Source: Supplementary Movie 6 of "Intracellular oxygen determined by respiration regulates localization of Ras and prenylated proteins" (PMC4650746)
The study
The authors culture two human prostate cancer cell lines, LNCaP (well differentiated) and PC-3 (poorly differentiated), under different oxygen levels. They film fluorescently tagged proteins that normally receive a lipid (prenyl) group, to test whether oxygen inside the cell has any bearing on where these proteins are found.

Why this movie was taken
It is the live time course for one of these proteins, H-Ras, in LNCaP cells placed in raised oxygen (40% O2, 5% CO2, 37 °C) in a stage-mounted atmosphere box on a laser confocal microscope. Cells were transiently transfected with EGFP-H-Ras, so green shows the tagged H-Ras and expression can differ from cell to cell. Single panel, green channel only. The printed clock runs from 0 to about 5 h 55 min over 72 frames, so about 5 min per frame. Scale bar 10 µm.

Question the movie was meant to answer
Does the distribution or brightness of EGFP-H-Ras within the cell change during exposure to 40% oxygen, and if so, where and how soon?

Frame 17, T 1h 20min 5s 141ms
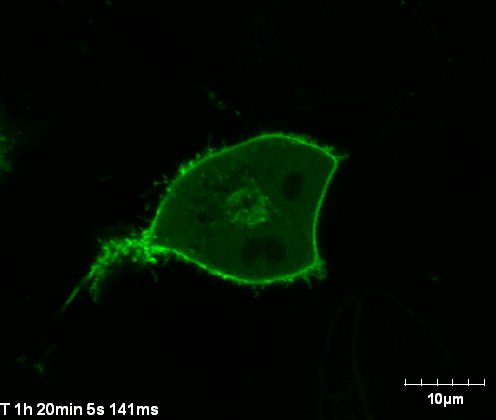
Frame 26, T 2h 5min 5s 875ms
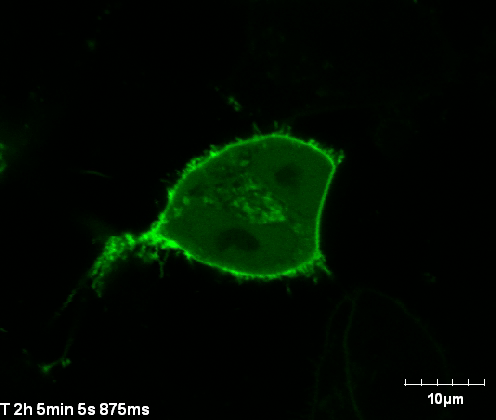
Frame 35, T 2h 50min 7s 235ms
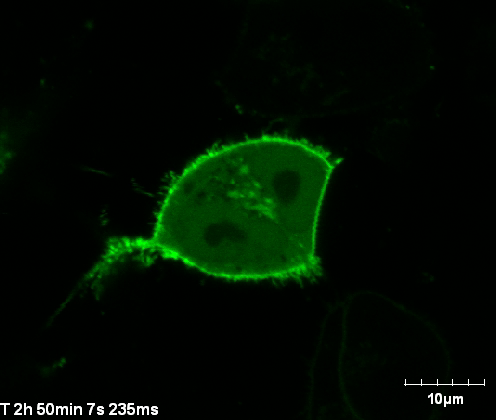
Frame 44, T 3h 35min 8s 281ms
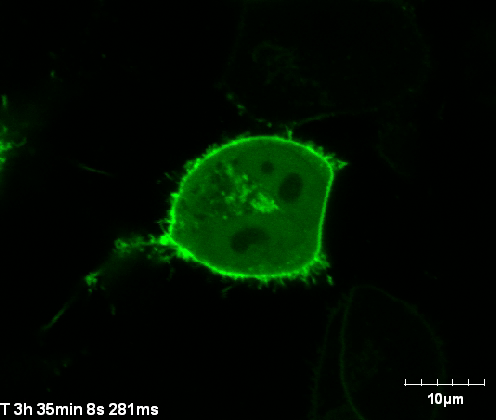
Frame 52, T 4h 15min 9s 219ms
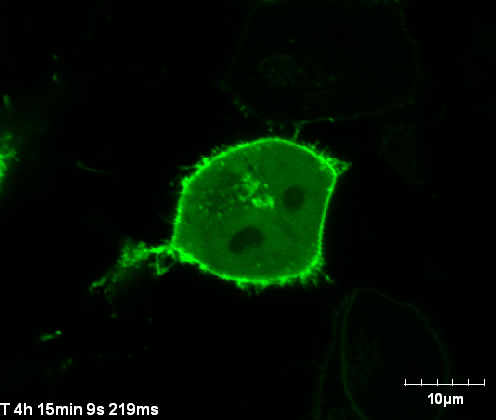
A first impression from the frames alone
The presumed nuclei fill with H-Ras and end up at least as bright as the neighbouring cytoplasm. Seen: both smooth regions rise with the diffuse pool, and in late frames they look as bright as or brighter than the mottled cytoplasm, while the dark bodies stay excluded. Known: lipidated H-Ras is a membrane protein, and a fusion of about this size can cross nuclear pores slowly. Inference: a large soluble pool exists and enters nuclei, from unprenylated H-Ras, chaperone-bound H-Ras or EGFP cleaved from the fusion. Brighter nuclei could simply mean that organelles take up cytoplasmic volume. If this is full-length unprenylated Ras, it is a direct readout of failed lipidation and may be the most informative compartment.

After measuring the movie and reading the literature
Soluble Ras brightens nuclei faster than cell membrane
In the one bright prostate cancer cell that could be measured, kept in high oxygen for six hours, green-tagged Ras in two presumed nuclei brightened in step with the cytoplasm, about fourfold, while a measured stretch of the outer membrane about doubled; whether oxygen caused this was not tested.

What could not be tested comes first. No DNA dye, volume marker, uncropped blot or 20% oxygen time course is available, so nuclear identity, lipid state and the role of oxygen are inferred. The measurement rests on one H-Ras cell, with two presumed nuclei.

Membrane-bound Ras should be kept out of the nucleus. In this LNCaP cell two smooth regions with large dark bodies flank a bright perinuclear structure and look like nuclei with nucleoli. The presumed nucleoplasm climbs from 16 to about 96-99 grey levels. By eight-frame averages it rises 4.4-fold and mottled cytoplasm 4.3-fold. Both nuclei (2 of 2) thus end as bright as the median cytoplasm (1.05-1.10), though slightly below its brighter part (0.96-0.97). They do not fill from empty: the ratio is already 0.8-1.0 at the start.

The comparison with membrane matters more. An unsaturated stretch on the right edge only doubles, so membrane/nucleus falls from 5.3 to 2.0. The authors saw the cytosol brighten and suggested bleed from the membrane. Haze should lift nucleolus and nucleoplasm alike. Over frames 18-72, when focus on the dark bodies is good, their difference rises 2.9-fold against 1.7-fold for that membrane. Bleed is therefore unlikely to be the whole source, but the dark bodies also brighten, so it may supply up to half of the signal, and haze from the perinuclear structure was not measured.

Evidence against a general effect: a dim neighbour's rim brightens from 5 to 22 while its interior stays below 2 levels (unsegmented boxes). The soluble pool may belong to strong expressers. Movie 8, with Rab5a, shows nuclei brightening twofold in 2 of 2 measured cells, but in one the nucleus stays at 0.57-0.81 of cytoplasm. Three 3D projection movies cannot test it.

Fig. 3c shows this cell; Fig. 3a plots the opposite trend as a mean of seven; the schemes draw nuclei empty. The paper thus reports the cytosolic rise but not the nuclear one.

The best reading is a soluble pool crossing nuclear pores and growing with continued expression. The nearest paper, PMC2908739, shows that prenylation-blocked EGFP-Rabs spread through nucleus and cytoplasm like EGFP alone, so the kind of event is known. What is left as new is its growth, in one cell, under a treatment said to promote prenylation. Free EGFP remains open because the blot is cropped. A full-length blot, a 20% oxygen movie and a soluble red marker would decide.

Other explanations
1. Membrane light bleeding inward (authors' explanation). For: dark bodies rise 3.6x; haze may supply up to half the signal. Against as sole cause: in frames 18-72 nucleoplasm minus dark body rises 2.9x against 1.7x for right-edge membrane. Assumes haze is similar over both compartments, and light from the bright perinuclear structure or from membrane above and below was not measured. About 0.07 as sole cause.
2. Free EGFP or fragment. Ratio near 1 and nucleolar dimming fit it. Fig. 3b shows one EGFP band but is cropped. About 0.25.
3. Gain or display change. Background is constant and compartments rise by different factors; unknown gamma could alter the factors. About 0.05.
4. Not nuclei. No DNA dye. Against: two smooth regions with large soft-edged dark bodies, like Movie 8 nuclei whose boundaries are visible. About 0.05.
5. Rounding or focus as the main cause. Area falls only 16% and the rise is steady. About 0.05.
6. Active nuclear import. The ratio stays near 1. About 0.03.

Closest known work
Nearest: PMC2908739 (opened, matched passages), mevastatin block-and-release with EGFP-H-Ras and EGFP-Rabs. Same: unprenylated EGFP-Rabs are diffuse in nucleus and cytoplasm like EGFP alone; H-Ras reaches Golgi in 30 min after release. The nuclear wording read is for Rabs, not H-Ras. Left as new: only that, in one cell under a treatment said to promote prenylation, a nucleo-cytoplasmic H-Ras pool grows faster than a measured stretch of membrane.
PMC5738693 (opened, matched passages): statins stop GFP-K-Ras reaching the membrane; no nuclear readout in those passages.
PMC7893820 (opened, matched passages): GFP-Ras traffic; HRAS does not bind PDE6delta, weakening the chaperone alternative.
PMC3828362 (abstract only): nuclear active Ras in yeast.

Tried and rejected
Filling from empty: rejected, ratio about 0.8-1.0 at the start. Nuclear excess over bright cytoplasm: rejected, 0.96-0.97 at the end. The 5.5x contrast rise as headline: dropped in favour of 2.9x over frames 18-72, because early focus and ring contamination inflate it. Rim mean: clipped late, so secondary. Fixed upper patch: dropped once the bright perinuclear structure entered it. Oxygen as cause: not testable. Generalising to other LNCaP cells: not supported; the dim neighbour's interior stayed near background.

